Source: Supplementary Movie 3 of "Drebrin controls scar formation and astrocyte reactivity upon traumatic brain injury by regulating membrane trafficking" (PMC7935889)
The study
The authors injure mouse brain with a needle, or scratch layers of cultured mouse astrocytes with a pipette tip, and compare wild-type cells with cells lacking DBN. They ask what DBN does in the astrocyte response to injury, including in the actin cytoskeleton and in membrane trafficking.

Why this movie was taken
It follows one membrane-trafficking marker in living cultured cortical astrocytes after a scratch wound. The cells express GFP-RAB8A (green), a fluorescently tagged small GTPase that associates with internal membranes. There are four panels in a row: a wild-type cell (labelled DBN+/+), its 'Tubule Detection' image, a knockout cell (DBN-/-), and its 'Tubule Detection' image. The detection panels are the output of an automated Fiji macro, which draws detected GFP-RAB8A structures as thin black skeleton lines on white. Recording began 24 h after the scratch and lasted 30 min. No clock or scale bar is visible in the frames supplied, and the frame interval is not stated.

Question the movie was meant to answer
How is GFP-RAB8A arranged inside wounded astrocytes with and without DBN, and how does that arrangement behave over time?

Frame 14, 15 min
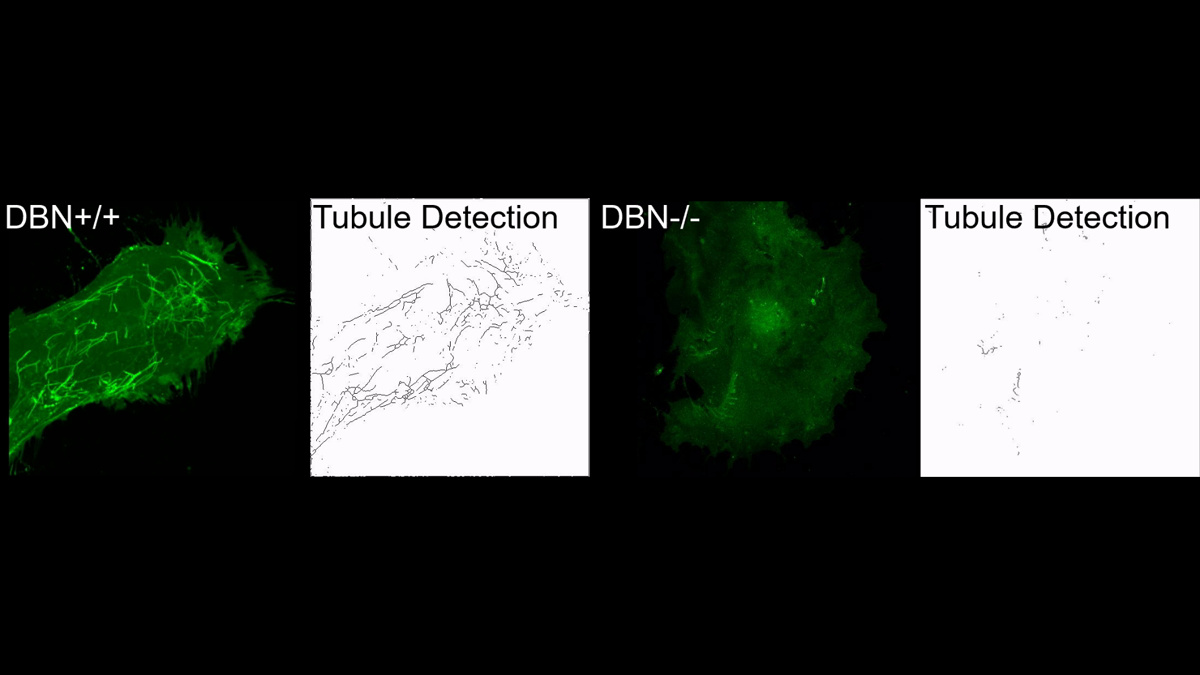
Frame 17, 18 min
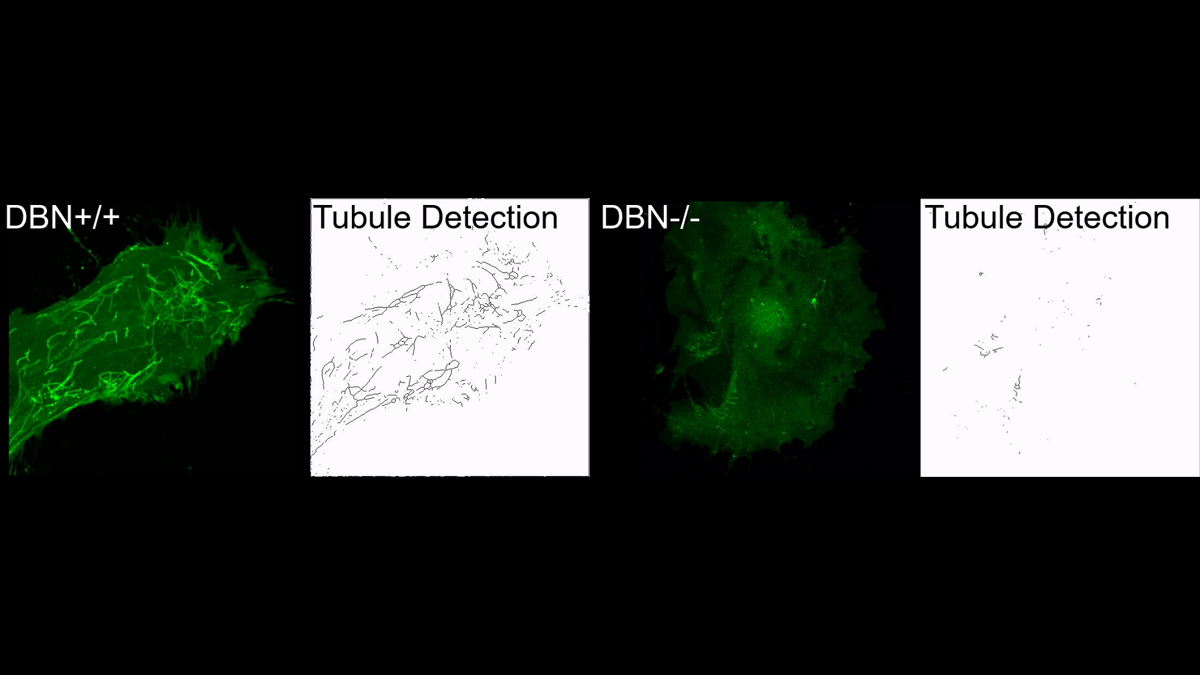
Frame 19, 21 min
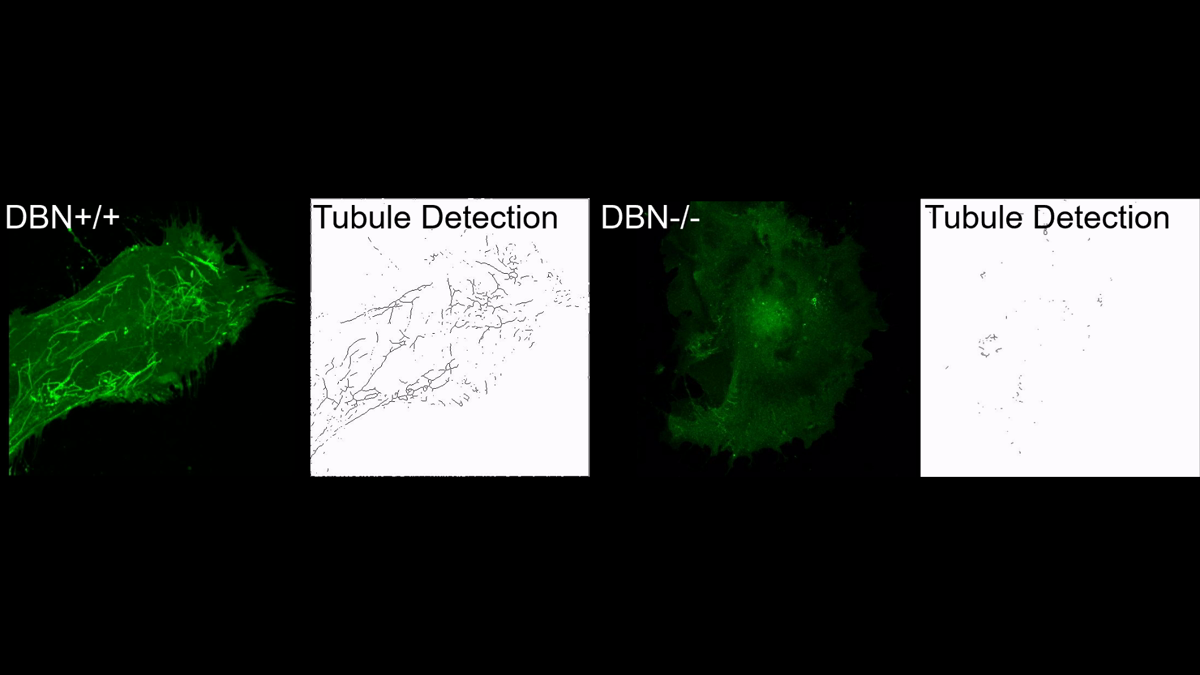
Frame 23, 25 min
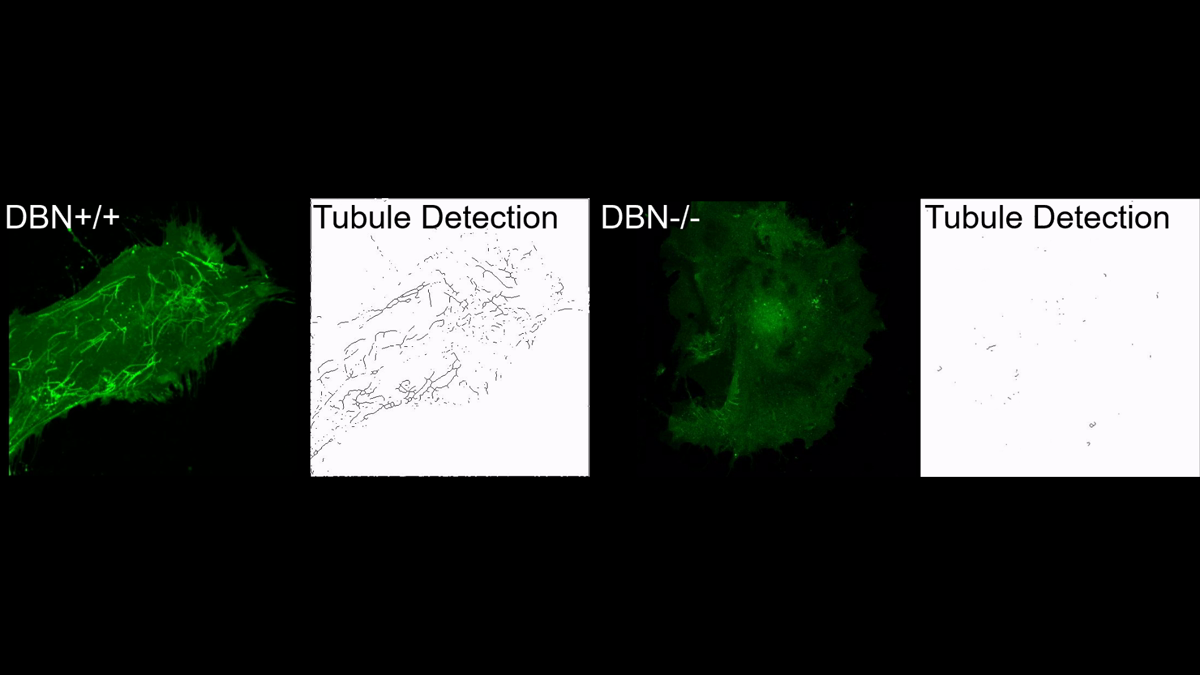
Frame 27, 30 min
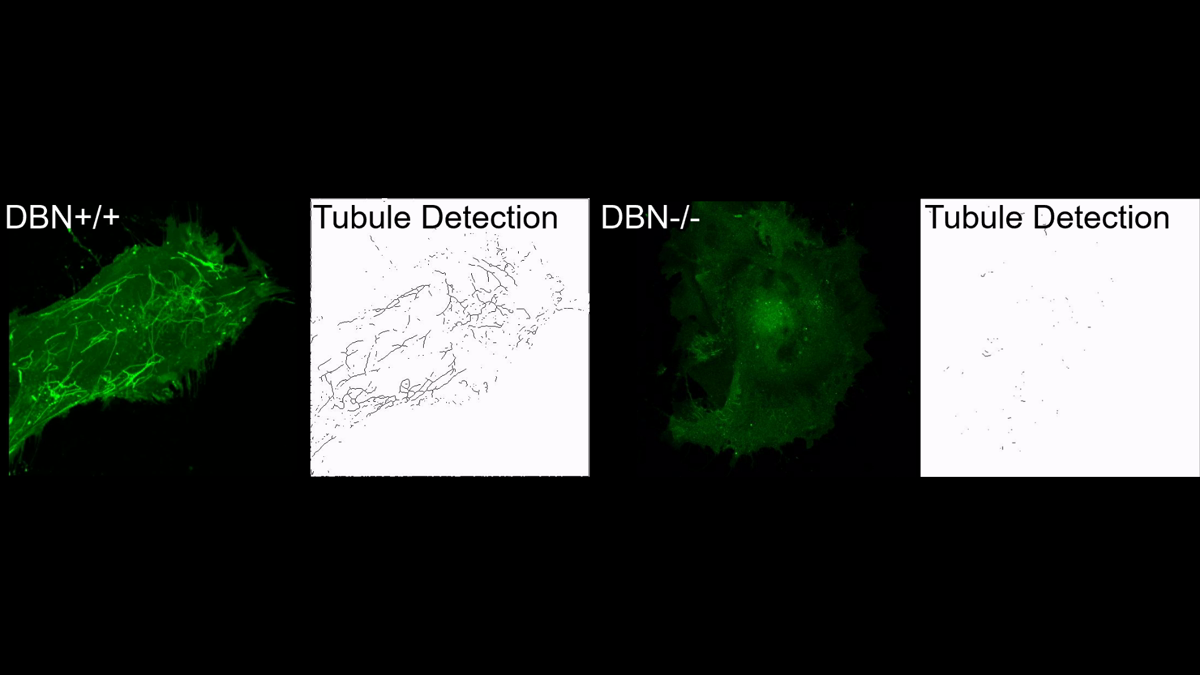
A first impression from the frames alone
After losing its tubule, the organelle opens into a spiky ring, then breaks up at several points into fine specks. Seen: the compact bright body has short projections at 18 min and is a hollow ring at 20-23 min. It is irregular at 24, a cluster at 25-27 and faint specks by 30 min. The ordered course (compact, hollow, clustered, dispersed) takes about 12 min. Inference: the organelle may swell after the link is lost and then vesiculate from several sites, switching from one long tubule to many small carriers. In a DBN-null cell, excess branched actin could favour cutting or budding over tubule growth, which would give a mechanism for the missing network. Actin is not labelled, and single fission events are not resolved.

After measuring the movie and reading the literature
A membrane organelle spreads into a speckled patch
In one astrocyte lacking drebrin, one bright RAB8A-coated compartment loses its compact core over about six minutes and becomes a dim, speckled patch, but true breakup is not proven, the earlier 'tubule loss' and 'spiky ring' stages fall on sudden focus jumps, and no clear hollow ring is present.

Reactive astrocytes normally build long RAB8A tubules; without drebrin they do not. The first reader saw one RAB8A body in the knockout cell lose its tubule, open into a spiky ring and vesiculate. That is 1 event in 1 cell, and only part of it holds. Scission, actin and drebrin dependence could not be tested, and a test for discrete fragments did not support them.

What holds is that the body loses its compact core. At frame 22 it has one bright core; from 23 it looks like a cluster, and by 27 dim specks. Its peak halves (146 to 72) while local signal falls 21% (5149 to 4079). It changes most of 25 puncta tracked in that cell (peak ratio 0.36, next 0.66). Matching frame 27 to frame 22 takes a 2.50 px blur for this body but at most 1.25 px for 13 others. The spreading is therefore local.

What this does not show is breakup. Once blurred, frame 22 explains frame 27 about as well for this body as for several neighbours, and several local maxima already existed at frame 16. A body moving in depth remains possible.

The hollow stage is not supported: raw values at frames 20 and 22 show a filled core, and the dark gap lies between core and lower lobe.

The start is unsafe. Between frames 16 and 18 the knockout panel changes in a concentric pattern without drift; lamella and extracellular debris dim while the nuclear haze and wild-type panel do not. This looks like a focus or sample-height jump, and it coincides with tubule loss and the first projections. A smaller one at 22-23 coincides with core-to-cluster. Frames 22 and 27 are close in global state, so the endpoint change survives but its timing does not. Before the jump, from frame 12 to 16, the outer body lost signal while the inner gained, suggesting that tubule content flowed inward (inference).

No clean repeat appeared in 4 other movies; one SMIFH2 group is a weak partial match. The screen gave no usable genotype rate. Excess branched actin need not favour cutting: elsewhere it stalls fission.

The source paper reports fragmented tubules, stub-bearing cisterns and EGF-induced cisterns that rapidly disappear, but I did not find this event. Vacuole crenation and fragmentation are known as macropinosome resolution.

Verdict: a real, local, single change, most likely ordinary endosome resolution. The useful by-product is a warning that focus jumps here can mimic tubule loss.

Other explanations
1) The body alone moves in depth or out of the imaged stack, or a focus step exposes other slices of an unchanged complex body (about 30%). For: steps at 16-18 and 22-23; a single 2.50 px blur describes frame 27 about as well as neighbours are described; puncta over the nucleus dimmed 115 to 61 over frames 1-8. Against: spread persists at 27, near the global state of 22, and neighbours do not blur. The first reader's refutation test, volumetric imaging, cannot be run.
2) Still-connected compartment that flattens, crenates or makes short stubs without fission (about 15%). For: arms at 17-22, retained flux. Not separable.
3) A tethered cluster of vesicles that loosens (about 10%). For: multi-peaked. Against: compact at frames 2-15.
4) Bleaching or codec: unlikely; most puncta stable, WT panel flat.
5) Arp2/3-driven over-fission specific to DBN loss: untested; spread branched actin stalls bud fission elsewhere.
6) Swelling then vesiculation: not supported; no enlarged hollow stage.

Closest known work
Nearest: PMC7935889 (source, opened): unstable RAB8A cisterns after EGF and cisterns with stubs in fixed Dbn-/- cells. What is left as new is one unstimulated body, away from the edge, followed while it spreads.
PMC9630563 (opened passages; review): macropinosome resolution: shrink, crenate, tubulate, fragment. Same possible shape course; immune cells, not RAB8A/DBN.
PMC3091875 (opened passages): tubule pinches off and the residual endosome matures; there the body does not scatter.
PMC4214196 (opened passages): EHD1/GRAF1 vesiculation of MICAL-L1 tubular recycling endosomes, which recruit Rab8; tubules, not a compact body.
PMC8113518 (opened passages): JRAB/Rab8A droplets fuse and extend a tube; opposite direction.
PMC9274145 (opened passages): extended branched actin stalls endosome bud fission; argues against 'more Arp2/3 means more cutting'.
PMC8325962, PMC9203271 (not opened; abstracts in search results): macropinosome tubulation, shrinkage and budding.

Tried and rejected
Hollow-ring test: negative. Lateral drift: at most 0.2 px. Blur test, calibrated on 13 other puncta: amount of blur is exceptional, residual is not, so fragments are unproven and my earlier use of a check is withdrawn. Local-maxima counting: not discriminating, five already at frame 16. Bleaching: rejected by neighbours. Automated search: main WT gave 13 events in 815 tracks and main KO 4 in 60, but inspected WT hits were moving or fading rods and edges, and 3 of the 4 KO hits were puncta over the nucleus early in the movie, so these are not rates. This also means the screen gives no genotype difference.

